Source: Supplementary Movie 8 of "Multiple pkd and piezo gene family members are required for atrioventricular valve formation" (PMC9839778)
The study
The authors use zebrafish mutants and live imaging of the larval heart to test whether membrane mechanosensors of the Pkd and Piezo families act in forming the atrioventricular (AV) valve, between atrium and ventricle.

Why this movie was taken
It belongs to a set comparing calcium in wild-type, pkd triple mutant and tnnt2a morphant hearts. This larva, 78 hours post-fertilization, was injected with tnnt2a morpholino ("tnnt2a MO"), used as a blood-flow-defective condition. The fli1a:Gal4FF; UAS:GCamP6s line reports endothelial, including endocardial, calcium (brighter when calcium rises), shown in false colour, apparently blue low to red high (no colour key visible). Single panel: maximal projection assembled from spinning disc movies at planes 4 µm apart. The paper's figure shows these hearts in ventral view, anterior up, ventricle left, atrium right. 30 ms per frame; printed clock 0 to 1770 ms. The description says 3 cardiac cycles, but the first and last frames both read "Cycle 1". Scale bar 50 µm.

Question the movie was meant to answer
How is the calcium signal distributed across the heart in this condition, and does it change over time?

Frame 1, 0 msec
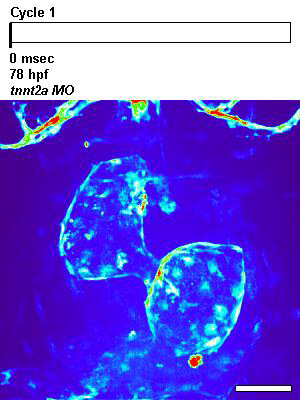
The heart here is a two-chambered pump lined by endocardium, a thin endothelial sheet. Blood normally enters the atrium, passes through the narrow AV canal into the ventricle and leaves by the outflow tract. In beating zebrafish hearts, mechanical forces are known to drive calcium oscillations in AV endocardium and, through TRP, Pkd and Piezo channels, flow-responsive genes such as klf2a that help shape the valve (PMC13025464). Knocking down tnnt2a removes cardiac troponin T, which couples calcium to sarcomere contraction in the myocardium, so the heart should stay silent and the endocardium lose both flow and cyclic stretch. The movie asks what endothelial calcium remains.

At this instant the endocardium outlines both chambers, joined by a slender canal. Its GCaMP6s signal is low to moderate and patchy, with scattered brighter cells or groups of cells in both chambers. The canal's ventricular side is dim, but at its atrial end a bright strip of atrial wall runs across and beyond the opening. That strip and a small ventricular patch near the probable outflow are the strongest cardiac signals. Wall seen edge-on in the projection, and uneven reporter expression, could exaggerate both. Vessels anterior to the heart are brighter than most of it, so the reporter clearly works. One frame cannot show whether the heart is still or calcium steady.

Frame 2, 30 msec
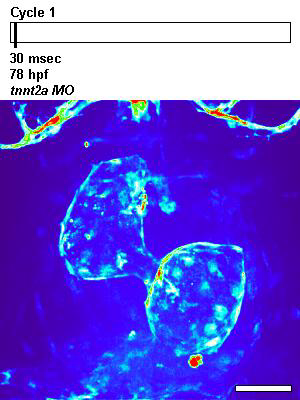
The heart neither contracts nor visibly changes its calcium over these 30 ms: both chamber walls and the AV canal hold their outline, and the same endocardial cells stay brighter than their neighbours, including those in the strip of atrial wall at the canal's mouth. This fits a myocardium that cannot shorten without troponin T, but it does not yet prove it. Zebrafish hearts at this age usually beat about two to three times per second, so 30 ms covers less than a tenth of a cycle and could fall within a quiet phase.

The steady calcium signal says even less, because GCaMP6s typically takes a hundred milliseconds or more to brighten and longer to fade, so a rise starting now could still be invisible. The patchiness therefore probably reflects standing differences in resting calcium or reporter level between cells. Following the walls through a full beat's worth of time will be the real test of arrest.

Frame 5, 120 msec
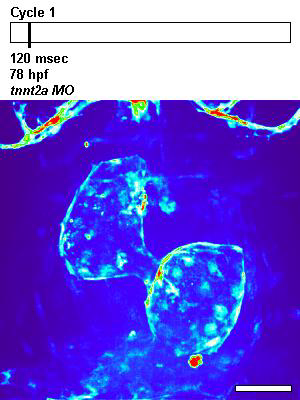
The heart stays still and endocardial calcium stays flat through 120 ms, roughly a quarter to a third of a normal beat at this age. That weighs more heavily for arrest than the previous 30 ms did: a beating atrium or ventricle would probably have begun to narrow or refill by now, yet both chamber walls and the AV canal keep the same outline at every step. A long pause in a slow heart is still possible.

The same endocardial cells remain brighter than their neighbours, and no cell brightens or fades beyond flicker. GCaMP6s could now show the start of a strong rise, so no large, fast transient is evident, though a weak or slow one could be missed. With no wall motion, the endocardium is probably missing its cyclic stretch. Loss of flow is inferred, because this line does not label blood cells.

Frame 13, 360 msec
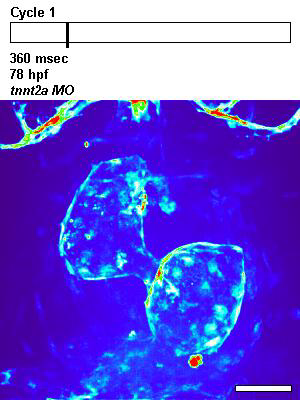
The heart has now passed through most of a normal beat, and perhaps a whole one, without contracting. Larvae of this age beat about every 340 ms in other work (PMC13262856) and about every 510 ms in this study's wild-type movie. Neither chamber narrows or refills, and the AV canal keeps its shape, so the reading of arrest is much firmer, though a slow beat is not excluded. In the wild-type heart, by contrast, both chambers change shape plainly over the same time.

Endocardial calcium stays flat too: the brighter cells in both chambers and in the atrial strip at the canal's mouth hold their level, and the canal cells show no flash. GCaMP6s has had time to reveal a strong transient, so no strong beat-linked signal is evident so far, leaving only standing differences between cells. In other work, troponin T-deficient hearts keep cycling calcium in their myocardium, though more slowly than normal (PMC11118826), and this reporter does not label myocardium. Endocardial silence would thus fit lost mechanical input rather than lost electrical activity, but this movie alone cannot show the cause.

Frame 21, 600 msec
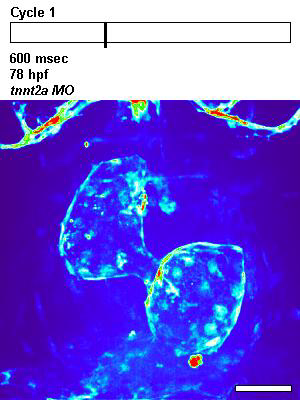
The heart remains arrested and its endocardial calcium flat through 600 ms, longer than one normal beat and up to nearly two at this age. Neither chamber narrows or refills, and the AV canal neither closes nor opens wider, so only a slow rhythm could still be hidden.

The new information concerns the brighter cells. GCaMP6s usually loses much of a transient's signal within about a second, so cells caught just after a calcium spike should have begun to dim by now. Instead, those in the atrial strip at the canal's mouth and those scattered over both chambers hold their level, which favours standing differences in resting calcium or reporter amount over recent spikes.

No canal cell fires either. Mechanosensitive channels there are probably receiving too little stretch or flow to admit a detectable calcium pulse, leaving pumps and leaks to set a steady baseline. Infrequent signals, many seconds apart, would escape so short a recording.

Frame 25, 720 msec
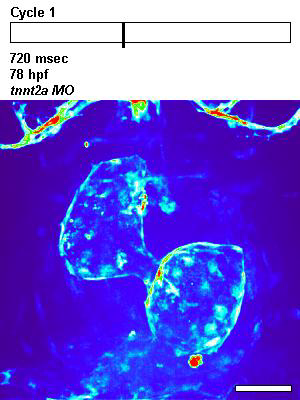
The heart stays arrested and its endocardial calcium flat through 720 ms, the time of about one and a half to two normal beats. Neither chamber nor the AV canal moves, no canal cell flashes, and the brighter atrial and ventricular cells hold their level.

The vessels anterior to the heart also keep their position and calibre, but this says little about circulation. In this study's wild-type movie the corresponding vessels shift by less than half a micrometre while the heart beats, so the evidence for arrest rests on the chambers themselves. What the vessels do show is that their endothelium keeps a strong, steady GCaMP6s signal in a larva that should have no flow. A bright signal therefore does not in itself imply active mechanical stimulation. It probably reflects higher reporter expression or resting calcium, which this single-colour sensor cannot separate.

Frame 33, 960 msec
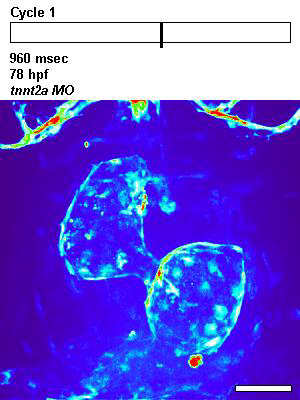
The heart stays arrested and its endocardial calcium flat through 960 ms, the time of about two to three normal beats. Any rhythm faster than about one beat per second should have shown itself by now, yet neither chamber nor the AV canal moves. The ventricular side of the canal stays dim, and the brighter cells of both chambers and the strip at the canal's atrial mouth hold their level.

The canal's form may record a longer history than this clip. In other work, endocardial cells gather into a ring at the AV boundary by 48 hours and form cushions more than one cell thick by 72 hours, whereas hearts lacking troponin T fail to form the ring (PMC406391). This study's wild-type heart likewise carries a broad cluster of bright cells at the canal. Here the canal looks like a simple narrow tube with no obvious thickened leaflets, as expected if mechanical input has been missing since the heart should have begun to beat. The bright strip at its atrial end is thin and continuous with the atrial wall. A maximal projection can hide small folds, however, so this is only a hint of failed valve formation.

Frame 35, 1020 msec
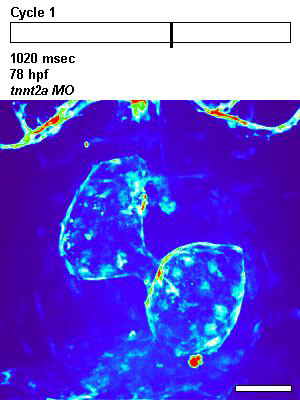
The heart stays arrested and its endocardial calcium flat through 1020 ms. Neither chamber nor the AV canal moves, the canal's ventricular side stays dim, and the same atrial and ventricular cells remain brighter than their neighbours, so this interval extends the earlier reading rather than changing it.

The flatness is most informative in the dim, ventricular part of the canal. A maximal projection keeps only the brightest layer at each point, so a modest calcium rise at the canal's atrial end could hide behind the bright strip there, but the dim part has little to mask one. Its cells therefore probably had no strong pulse while they were being recorded. If the planes were filmed one after another, as seems likely, each cell was watched only during its own plane's short recording. Cells shown together here need not have been imaged together, so this projection cannot test for coordinated or rare signals across the endocardium.

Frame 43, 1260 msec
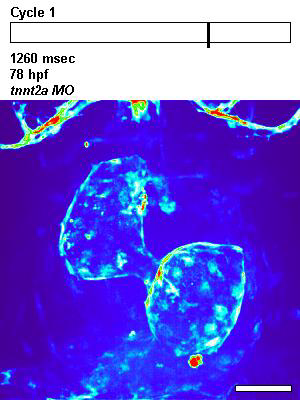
The heart stays arrested and its endocardial calcium flat through 1260 ms, the time of roughly two and a half to four normal beats. The chambers and AV canal do not move, the canal's ventricular side stays dim, and the brighter atrial and ventricular cells neither spike nor fade, which further favours standing differences between cells.

The quiet endocardium is probably alive rather than failing. Zebrafish larvae are small enough to get oxygen by diffusion and are known to survive several days without circulation. Here the endocardium remains a largely continuous lining with mostly low to moderate signal, whereas widespread cell death would probably bring sustained calcium overload or breaks in the sheet. A compact, very bright body beside the posterior end of the atrium, near the probable inflow, does not move or visibly dim, but most of it sits at the top of the display range, where further rises or small falls would not show. It could be an overloaded or dying cell, a strong expresser or autofluorescent material, so it is not evidence of active signalling.

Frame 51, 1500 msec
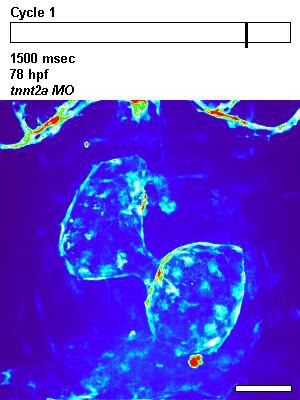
The heart stays arrested and its endocardial calcium flat through 1500 ms, the time of about three to four and a half normal beats. The chambers and AV canal keep their shape, and the canal's ventricular side stays dim. The recording has now spanned roughly the three cycles that this study's wild-type heart completes in the same time, so a beat-locked calcium signal would probably have repeated by now.

Signal does not spread between cells either: bright atrial and ventricular cells stay beside dim neighbours, with no wave crossing the sheet. In other endothelia, calcium rises can pass through gap junctions or released ATP, so the fixed mosaic again suggests standing differences between cells rather than active signalling.

The arrest cannot say which input matters, because losing troponin T should remove stretch and flow together. Nor does it identify a channel: Pkd and Piezo proteins may be present but unstimulated, a question for comparison with the beating wild-type and pkd mutant hearts.

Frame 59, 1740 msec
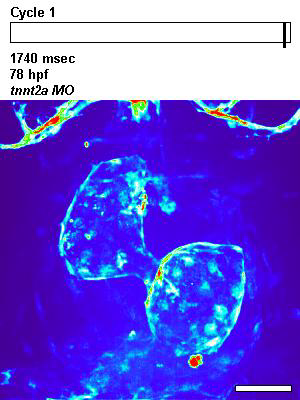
The heart stays arrested and its endocardial calcium flat through 1740 ms, nearly the end of the clip. Neither chamber nor the AV canal moves, which now makes any regular rhythm faster than about 35 beats per minute unlikely. The canal's ventricular side stays dim, and the same atrial and ventricular cells remain brighter than their neighbours.

The movie's answer is therefore a fixed, patchy endocardial signal with no visible pulse. The canal, where valve-forming cells would normally meet strong mechanical forces, has only a thin bright strip at its atrial mouth. In this study's wild-type heart, a broad cluster of cells at the canal stays bright through every phase of the beat, so what is missing here is that sustained cluster rather than simply a flash. Fewer cells gathered at the canal, lower calcium or weaker reporter could each explain the difference. Steady calcium probably means that entry and removal are balanced in each cell, with no beat to drive brief channel openings. That fits a need for mechanical input, but without a known shared intensity scale the level cannot be compared directly, and signals too small or too infrequent to catch are not excluded.

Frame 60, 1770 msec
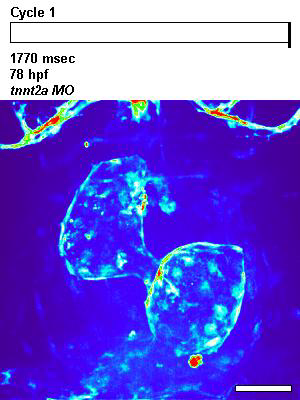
The heart ends the clip as it began, arrested and with flat endocardial calcium. Over this last 30 ms neither chamber nor the AV canal moves, the canal's ventricular side stays dim, and the brighter cells of both chambers keep their level. The printed cycle label also never passes 1, whereas the wild-type and pkd triple mutant movies of the same set mark three beats in 1560 and 1800 ms. The "3 cardiac cycles" in the description therefore probably means a matched recording length rather than beats of this heart.

One alternative remains for the silence. Zebrafish hearts normally start beating at about 24 hours, so an effective knockdown would have deprived this endocardium of stretch and flow for roughly two days. Its cells may be quiet because no force is opening their channels now, or because they never matured into valve-forming cells able to respond. In other work, troponin T mutants fail to gather AV endocardial cells into a ring, although bmp4 still marks the AV boundary (PMC406391), which keeps the second possibility open. Stopping a normal heart acutely, or applying force to this one, would separate these possibilities; this movie cannot.

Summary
The endocardium lines the heart and experiences stretch and flow with every beat. In beating hearts, such forces are known to drive calcium oscillations in AV endocardium and flow-responsive genes that guide valve formation (PMC13025464). Knocking down tnnt2a should disable myocardial contraction and so remove both forces.

From 0 to 1770 ms, time for about three and a half to five normal beats, neither chamber contracts or refills and the canal does not move. Endocardial GCaMP6s stays equally constant: the brighter atrial and ventricular cells at 0 ms remain bright at 360, 960, 1260 and 1770 ms, without visible flashes or spreading waves, and regional signals vary by only about 1% from frame to frame on the display scale. The slender canal is dim on its ventricular side, with a bright strip across its atrial mouth. Each cell therefore probably balances calcium entry and removal, with differences in resting calcium or reporter amount producing the patchiness. Absent flow is inferred, since blood is unlabelled. The arrest cannot separate stretch from flow, and nothing here shows whether Pkd or Piezo channels are present.

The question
Calcium signal is low to moderate and patchy across both chambers, strongest in the heart along the strip of atrial wall that crosses the canal's mouth and in a small ventricular patch near the probable outflow. The pattern does not visibly change: the frames at 0, 360, 960, 1260 and 1770 ms match. In the study's wild-type heart, a broad cluster of cells at the canal stays bright throughout each 510 ms beat. This heart lacks that broad cluster, so the difference lies in where bright cells gather, not only in the absence of pulses.

The movie answers clearly for strong, beat-scale changes, but only partly overall. Weak or infrequent signals could be missed, projection can exaggerate edge-on walls, and planes probably filmed in turn cannot test coordination between cells. One larva, with no known intensity scale shared with the beating hearts, cannot show whether resting calcium is reduced or whether the knockdown caused the silence.

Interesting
First, the atrial wall crossing the canal's mouth stays brighter than the rest of the canal. These cells could hold higher resting calcium, perhaps marking an AV boundary identity that persists without beating; in other work bmp4 still marks this boundary in troponin T mutants (PMC406391). Confidence is low, because edge-on wall or reporter level could explain it. A calcium-independent endothelial reporter, ratio imaging and unprojected planes would test this.

Second, vessels anterior to the heart stay brighter than most endocardium despite the arrest. Their endothelium may set resting calcium independently of flow, or simply express more reporter. The difference is clear, its cause uncertain. Ratio imaging before and after acutely stopping a normal heart would separate these.

Third, a compact, very bright body sits near the probable inflow. It could be a dying cell, a strong expresser or autofluorescent material. Its presence is certain, its identity unknown, and changes in it could be hidden at the top of the display range. A cell-death stain, a reporter-negative sibling and imaging over hours would distinguish these, and more larvae would show whether it recurs.

